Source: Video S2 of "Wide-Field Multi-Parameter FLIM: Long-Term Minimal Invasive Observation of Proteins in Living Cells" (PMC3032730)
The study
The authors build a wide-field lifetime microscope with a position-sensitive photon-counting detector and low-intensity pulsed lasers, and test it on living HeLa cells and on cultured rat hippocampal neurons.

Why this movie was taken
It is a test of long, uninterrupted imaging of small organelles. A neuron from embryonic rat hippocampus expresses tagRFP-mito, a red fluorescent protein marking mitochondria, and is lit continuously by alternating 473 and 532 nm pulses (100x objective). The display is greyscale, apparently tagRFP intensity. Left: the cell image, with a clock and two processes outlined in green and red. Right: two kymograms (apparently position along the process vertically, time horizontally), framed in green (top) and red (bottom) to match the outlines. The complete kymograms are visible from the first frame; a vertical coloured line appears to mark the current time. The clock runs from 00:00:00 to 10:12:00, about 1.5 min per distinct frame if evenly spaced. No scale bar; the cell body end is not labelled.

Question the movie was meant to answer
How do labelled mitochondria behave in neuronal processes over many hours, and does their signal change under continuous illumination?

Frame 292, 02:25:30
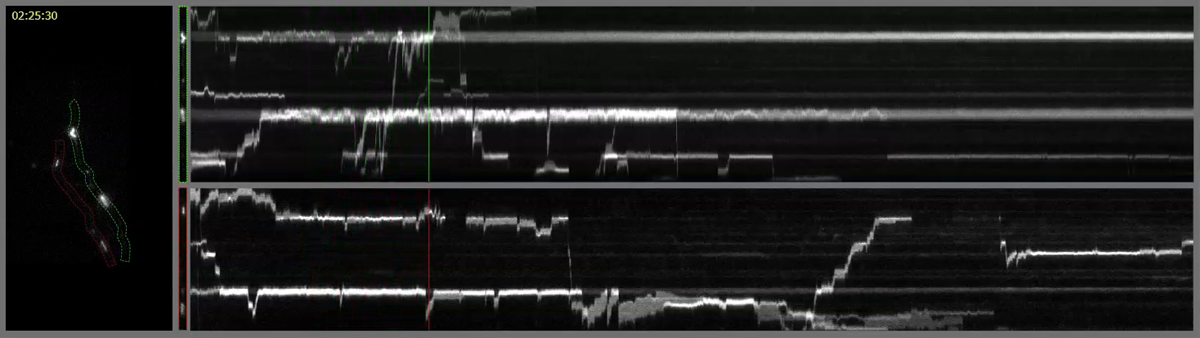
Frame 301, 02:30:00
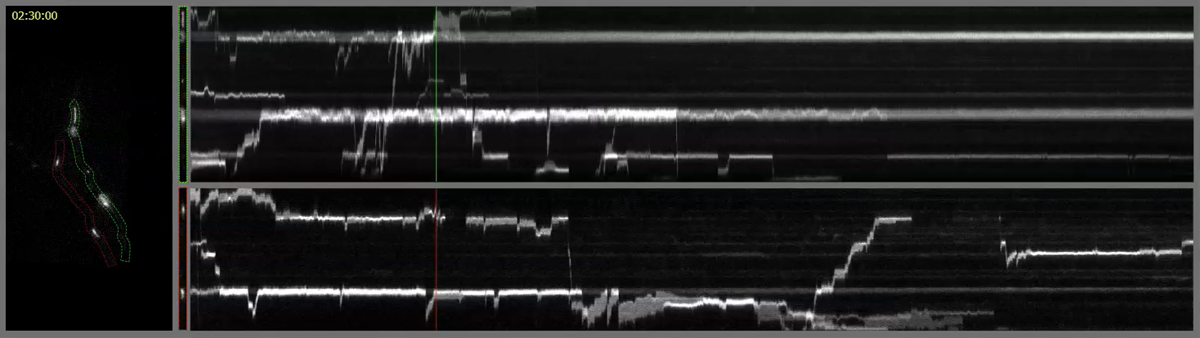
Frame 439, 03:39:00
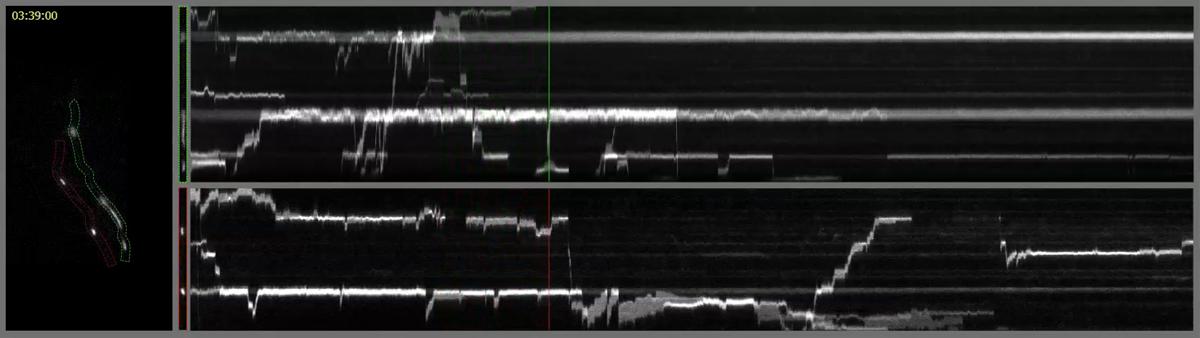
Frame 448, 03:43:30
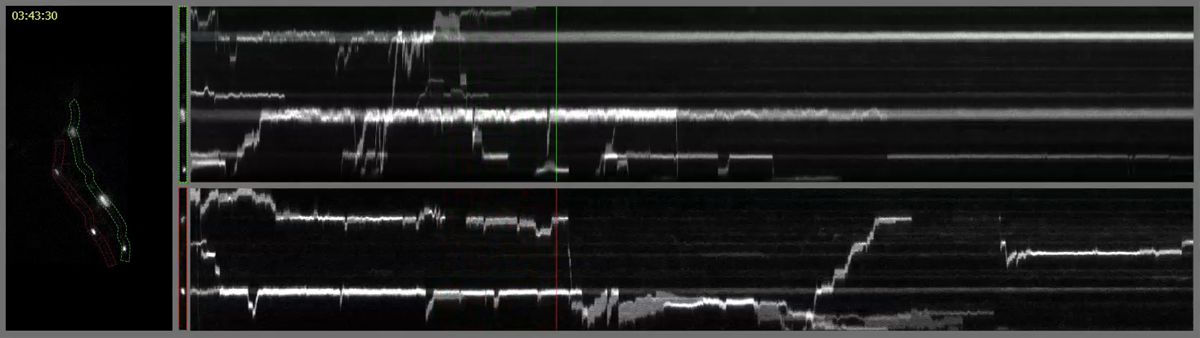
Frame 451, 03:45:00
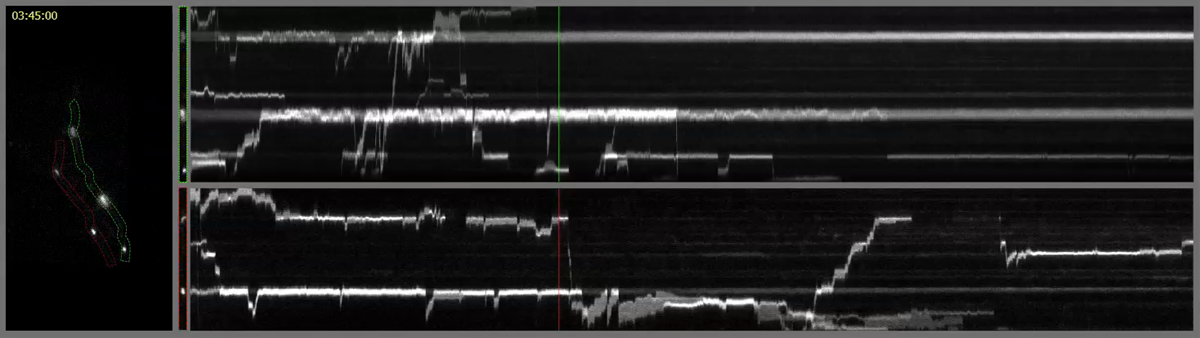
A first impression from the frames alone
Arrival of a travelling mitochondrion is often followed within minutes by mobilisation of one that had been parked for a long time. Seen: several long holds end or yield soon after a newcomer arrives. A visitor enters the first process near 1:32, and the captured mitochondrion leaves its hold of nearly an hour near 1:40, moving toward it. A newcomer is present near the lower end before the 3:39 strand extends toward it. In the second process, the upper mitochondrion reaches the lower one after 3:51, and the lower one loses its hours-long hold near 3:59. The 6:15 newcomer meets the parked bright body, and a climber leaves from 6:20. Counterexample: the 4:57 departure passes the lower parked mitochondrion of the first process without dislodging it. Known: motors and anchors compete, and mitochondria can fuse or touch. Inference: contact, shared motors or a locally spreading signal may release anchored organelles. The sample is small, and arrival and release could both reflect generally active periods.

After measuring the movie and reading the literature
Do arriving mitochondria set parked ones moving?
In one nerve cell filmed for ten hours, 8 of 22 departures of parked mitochondria followed another's arrival within ten minutes, about what shuffled timing gives, so arrivals cannot be shown to cause departures; once, a parked mitochondrion merged with a probably returning neighbour and left with it.

First, what was not shown. The claim needs many axons, blinded scoring and a marked partner; none is available. There is one cell, two processes and 22 scored releases, and cause was never tested.

A mitochondrion parked in a neurite can stay for hours, then leave. The first reader proposed that another's arrival helps free it. The four cited timings are largely right, but only one (233.5 -> 240 min) is a close approach of separate mitochondria followed by loss of a hold. In the 92-100 min case the partners are 40 pixels apart. At 3:39 the captured body stretches and withdraws, a gap remaining. The 6:15 newcomer probably came back after leaving 12-15 min earlier, though brightness does not settle identity.

Over the film, 8 of 22 releases follow any arrival within 10 min; shuffled times give 4.8-5.9. Eleven are followed by an arrival, and 7 follow one in the other process. Automatic scoring gives 4 of 19 against 3.9. The six holds of at least 57 min listed above ended with no newcomer in the preceding 10 min.

One result goes the other way. Restricted to independent newcomers, 6 of 22 at 10 min and 8 of 22 at 15 min exceed the null (p=0.01-0.05), with only 2 reversed at 10 min. This subset was defined late, over several windows, and shows nothing at 5 min. Without three doubtful arrivals it falls to 3 and 4 of 22, p>0.2, but that pruning is also post hoc.

The clearest event was not listed. A spot lay beside a larger body for about 21 min without leaving. The body left by the lower end, one came back from there at 27 min, joined the spot, and by 33 min a single elongated body had left, emptying the old stop. Total signal returned to roughly its value before the first departure (7194; later 7010-7410 in most frames), so this is probably the same neighbour returning. The joined signal was 20-34% above the sum first visible, so simple addition is not shown. Fusion and towing are inferred. Since the first contact moved nothing, contact alone was not enough here.

The source paper already reports frequent fusion between moving and stationary mitochondria; its Fig. 5c, another neuron, shows runners crossing parked mitochondria that stay. The nearest paper opened, on fly axons, quantifies such fusion. I found none reporting arrival-triggered release, but the key kiss-and-run paper could not be opened.

Verdict: events partly confirmed; association undecided and probably not causal; one pick-up (n=1), a new case of a known kind.

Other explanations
(a) Contact or shared motors release parked mitochondria as a rule (about 13%). For: 233-240 min; the 27-min pick-up. Against: the same spot stayed through ~21 min beside its neighbour; at 297.5 min a body passed the parked one, which stayed ~25 min; a body joining the lower stop of the second process at 18 min was followed by a departure only 17.5 min later; case 1 was 40 px apart, case 2 had a gap.
(b) Locally spreading signal (about 5%). For: case 1 at a distance; the independent-newcomer excess. Against: no excess for all arrivals. Never tested directly.
(c) Cell-wide active periods. For: both processes busiest early; 7/22 releases follow an arrival in the OTHER process within 10 min, near the 8/22 within the same one. Against on the minute scale: detrended activity uncorrelated (r -0.08 to -0.02; raw r=0.28 is the shared decline).
(d) Return or pass-through counted as arrival: likely at 27 and 376 min, possible at 169 -> 172.5 min.
(e) Outline artefact: at 156-169 min the upper mitochondrion of the second process is in a side branch, not gone.
(f) Drift or repeated frames: excluded. Display saturation at the capture site (4.6% of values >250) limits brightness sums there.

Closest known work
Nearest: PMC4705540 (opened, passages), Drosophila larval axons: 27 of 35 fusion/fission events were between stationary and moving mitochondria, ~0.05 per mitochondrion per min. Same: such encounters. Differs: the passages seen do not ask whether the parked one then leaves.
PMC3032730 (opened): same film; reports moving/stationary fusion and state transitions, no arrival-linked release.
PMC6579510 (opened, passages): zebrafish axons; movers near stationary mitochondria pause or slow. Differs: effect on the mover.
PMC8216566 (opened, passages): model with fixed restart rate, or transient-fusion exchange.
PMC4798454 (opened): abstract; one in 14 contacts gives fusion in cortical neurons.
PMC10645962 (opened, passages): COS-7 cargo collisions, tandem movement, hitchhiking.
PMC9626967 (opened, passages): review citing kiss-and-run (Liu 2009, PMC2771091, not open; main unread lead).
Left as new: one pick-up of a parked mitochondrion, probably by its own returning neighbour (n=1), and an undecided association.

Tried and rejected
Tests the claim needs: shuffled-time comparison (run: not significant for all arrivals, marginal for a subset); time reversal (run: against, 11 vs 8 for all arrivals; for the independent subset 6 forward vs 2 reverse, in favour); automatic scoring (run: against); other-process control (run: 7/22 vs 8/22, against); replicate axons, blinded scoring, photoactivated partner, anchor (syntaphilin/Miro) imaging (cannot be run here).
Entries from the process ends only: 1/22 at 5 min; 4/22 at 10 min, p=0.047-0.06; 4/22 at 15 min, p=0.14-0.20.
Planted-effect check of the independent-newcomer test: p<0.05 in 87% of trials if half of newcomers trigger a release, 59% if 30% do; a weak effect would often be missed. The automatic score ignores same-site meetings and cannot see the 27-min pick-up.
Manual list made by one unblinded scorer. My earlier reading of the 27-min newcomer as an independent visitor, with brightness equal to the sum, was withdrawn after checks.

